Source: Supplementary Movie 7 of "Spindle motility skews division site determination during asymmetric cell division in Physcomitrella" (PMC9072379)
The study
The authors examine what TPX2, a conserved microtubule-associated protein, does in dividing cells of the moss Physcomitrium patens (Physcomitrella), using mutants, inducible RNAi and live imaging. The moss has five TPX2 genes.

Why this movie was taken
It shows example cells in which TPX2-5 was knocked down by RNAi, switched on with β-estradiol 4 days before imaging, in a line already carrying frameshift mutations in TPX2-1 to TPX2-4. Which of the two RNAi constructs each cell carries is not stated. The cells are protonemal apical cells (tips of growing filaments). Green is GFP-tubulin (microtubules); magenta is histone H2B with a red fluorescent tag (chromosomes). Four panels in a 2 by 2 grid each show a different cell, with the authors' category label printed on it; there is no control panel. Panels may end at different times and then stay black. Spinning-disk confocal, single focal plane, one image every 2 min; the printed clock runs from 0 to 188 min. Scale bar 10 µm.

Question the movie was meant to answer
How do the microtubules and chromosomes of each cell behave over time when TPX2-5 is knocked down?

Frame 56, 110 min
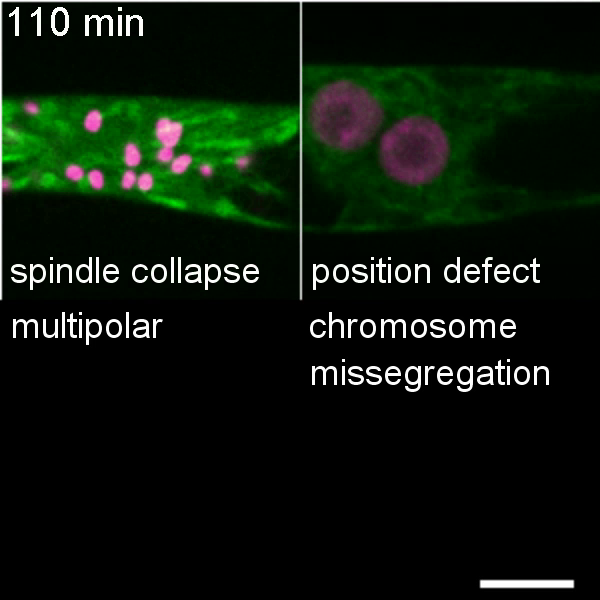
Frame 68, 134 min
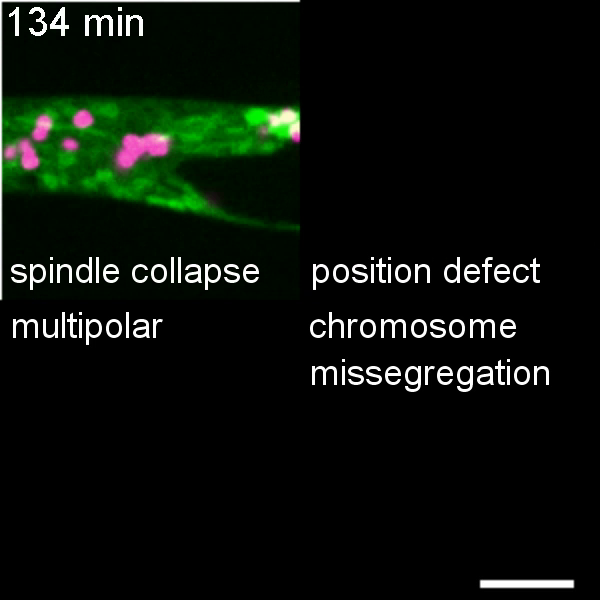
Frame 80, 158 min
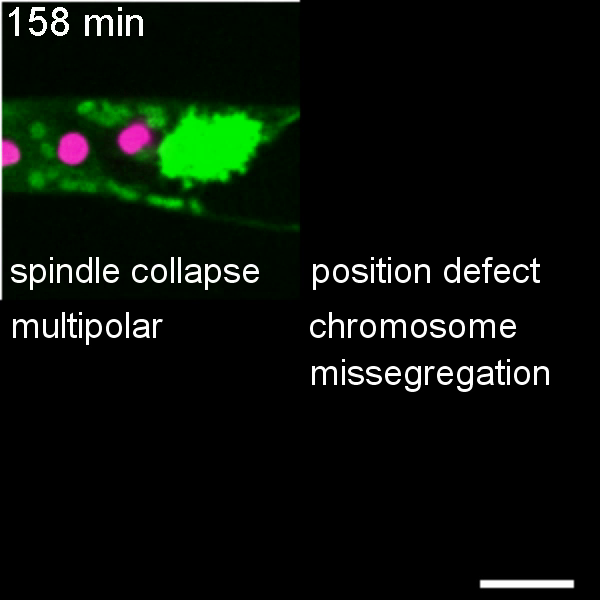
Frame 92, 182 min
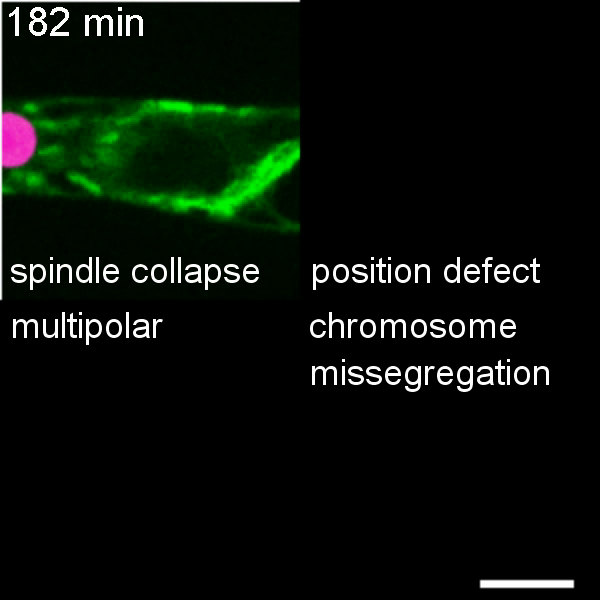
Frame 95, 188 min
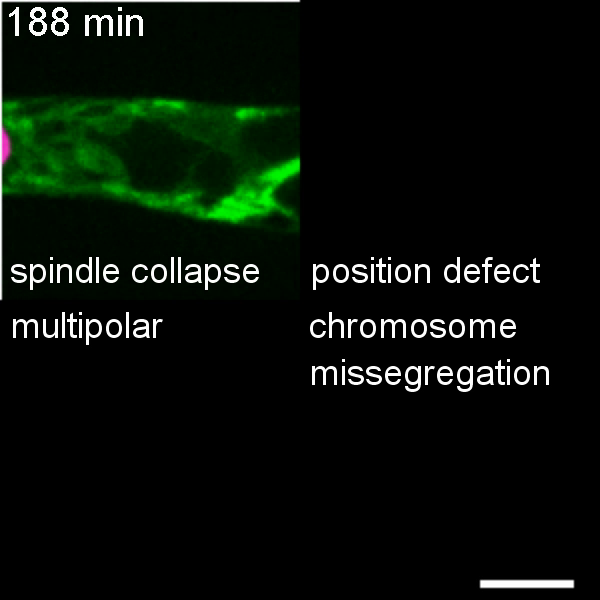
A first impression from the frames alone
A small local spindle appears just before the whole cell leaves a mitosis lasting over two hours. Frames: from 132-134 min a dense tubulin focus with a few chromosomes enters the imaged region. By 138 min chromosomes sit at its opposite ends, and by 140-144 min solid tubulin fills the gap. Most visible chromosomes lie outside it, stay lumpy until about 150 min, then round up by 154-158 min. The lag from local parting to rounding (about 12-16 min) is not far from the roughly 10 min in the "multipolar" cell, so one cell-wide exit probably covers chromosomes that never joined this spindle. Knowledge: one unattached kinetochore can hold the checkpoint on in many cells. Inference: either slippage came first and the local array happened to divide, or completing one small spindle helped tip a weakened checkpoint. The second order would be new, but the movie cannot decide between them.

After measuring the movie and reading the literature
Small partial spindle divides before stalled cell exits
In one moss cell stuck in division for over two hours, a small spindle holding a few chromosomes pulled them apart about 17-20 minutes before the scattered chromosomes outside it rounded into nuclei; the film cannot say whether the small spindle caused the exit.

What cannot be settled comes first: whether the small spindle caused this cell to leave mitosis needs a cyclin B or checkpoint reporter and whole-cell stacks, and the film has neither. What is seen is an order of events, in one cell.

A moss tip cell depleted of TPX2 loses its spindle, scatters its chromosomes and stays in mitosis for over two hours. A small array then slides into the imaged area, already formed, between 130 and 132 min, so 'appears' means 'enters view'. At 136 min it is about 8.7 by 3.3 µm with chromosomes in its middle; at 138 min chromosome bodies lie at opposite ends with tubulin between. It grows into a phragmoplast and opens into a ring. It held roughly 16-26% of the histone signal in this single, cropped plane.

Chromosomes outside it stay lumpy and then round at 154-158 min, 17-20 min after the parting. I used tubulin on these chromosomes as an exit mark. In two other cells it falls within 2-4 min of anaphase. Here it falls unevenly: on average it reaches local background at 142-144 min, but the middle group is there before the parting, the left group only by 146 min, and the right group, nearest the array, only by about 150 min. The mark is noisy, there is no outward wave, and an earlier drop occurred at 100-108 min. These results weaken the idea that the small spindle sent the signal, and weakly favour an arrest already decaying.

Of two collapse cells viewed, only this one shows chromosomes parting across a small array. In Supplementary Movie 6, a different mutant and cell type, a local array forms from about 165 min and brightens by 190, chromosomes clump by 195, and nuclei form later, with no parting visible. Four of four non-collapse cells in Movie 3 show one ordinary spindle.

My preferred reading, inferred, is one cell-wide switch to anaphase (about 75%), most easily seen where microtubules were bipolar. The causal reading gets 10%.

The paper reports collapse, arrest and missegregation but, in what I read, not the late local division; its text says such cells failed to form bipolar spindles. The nearest opened work, on moss kinetochore knockdowns, describes phragmoplast-like structures however badly chromosomes segregate. What remains new is one cell with a separate, late, partial spindle.

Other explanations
Shares of one total.
(1) Slippage or decay of the arrest first, and a bipolar bundle happened to be there: 50%. For: over 2 h arrest; Movie 6 without parting; early green drop at 100-108 min and middle group at background from 134 min. Against: left group keeps tubulin through 142 min; the array had metaphase-like brightness before parting.
(2) Completing the small spindle tipped a weakened checkpoint (novel case): 10%. For: array bipolar before outside chromosomes round. Against: same order expected from a common trigger; no near-to-far wave; 0 of 1 in Movie 6.
(3) Most chromosomes were attached out of plane or out of crop, checkpoint satisfied normally: 15%. For: single plane, crop. Against: many loose chromosomes in plane.
(4) Early phragmoplast-like bundle that merely swept up chromosomes: 12%. For: Movie 6. Against: chromosomes in its middle at 136 min and at its ends at 138 min.
(5) Artefact, splice or saturation: 3%. Against: checks.
(6) Other, including local exit not shared by the cell: 10%. For: unequal tubulin loss between groups.

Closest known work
Nearest opened: PMC6433463 (passages): moss kinetochore knockdowns; microtubules reorganised into phragmoplast-like structures on segregation in every cell regardless of missegregation severity. Same: abnormal exit with a phragmoplast. Differs: one spindle with lagging chromosomes. Left as new: a late, separate small spindle with most visible chromosomes outside it, in one cell. Source PMC9072379 (opened): collapse, arrest and missegregation, but not the local division. PMC7567738 (passages): wheat-rye meiosis, phragmoplast from kinetochore-generated microtubules without a bipolar spindle. PMC2728542 (passages): plant BUBR1, BUB3 and MAD2 on unattached kinetochores. Leads from memory, not opened: Rieder et al. 1997 PNAS, vertebrate cells with two spindles, the direct precedent for one spindle's anaphase preceding exit in another (the one id tried was not in the open collection); Komaki and Schnittger 2017 (a reference listed in PMC6433463).

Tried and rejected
Near-to-far wave of tubulin loss: rejected, the right group nearest the array loses it last. Slower rounding than other cells: dropped, depends on threshold. Sister separation outside the array: blob counts and areas show clumping from about 142 min, not resolvable. Fibre texture as an earlier exit mark: flat through 138 min. Mean green falls from about 106 min, confounded by the moving vacuole. Tubulin peak intensity: saturated. Searches for the two-spindle precedent returned only general checkpoint papers.

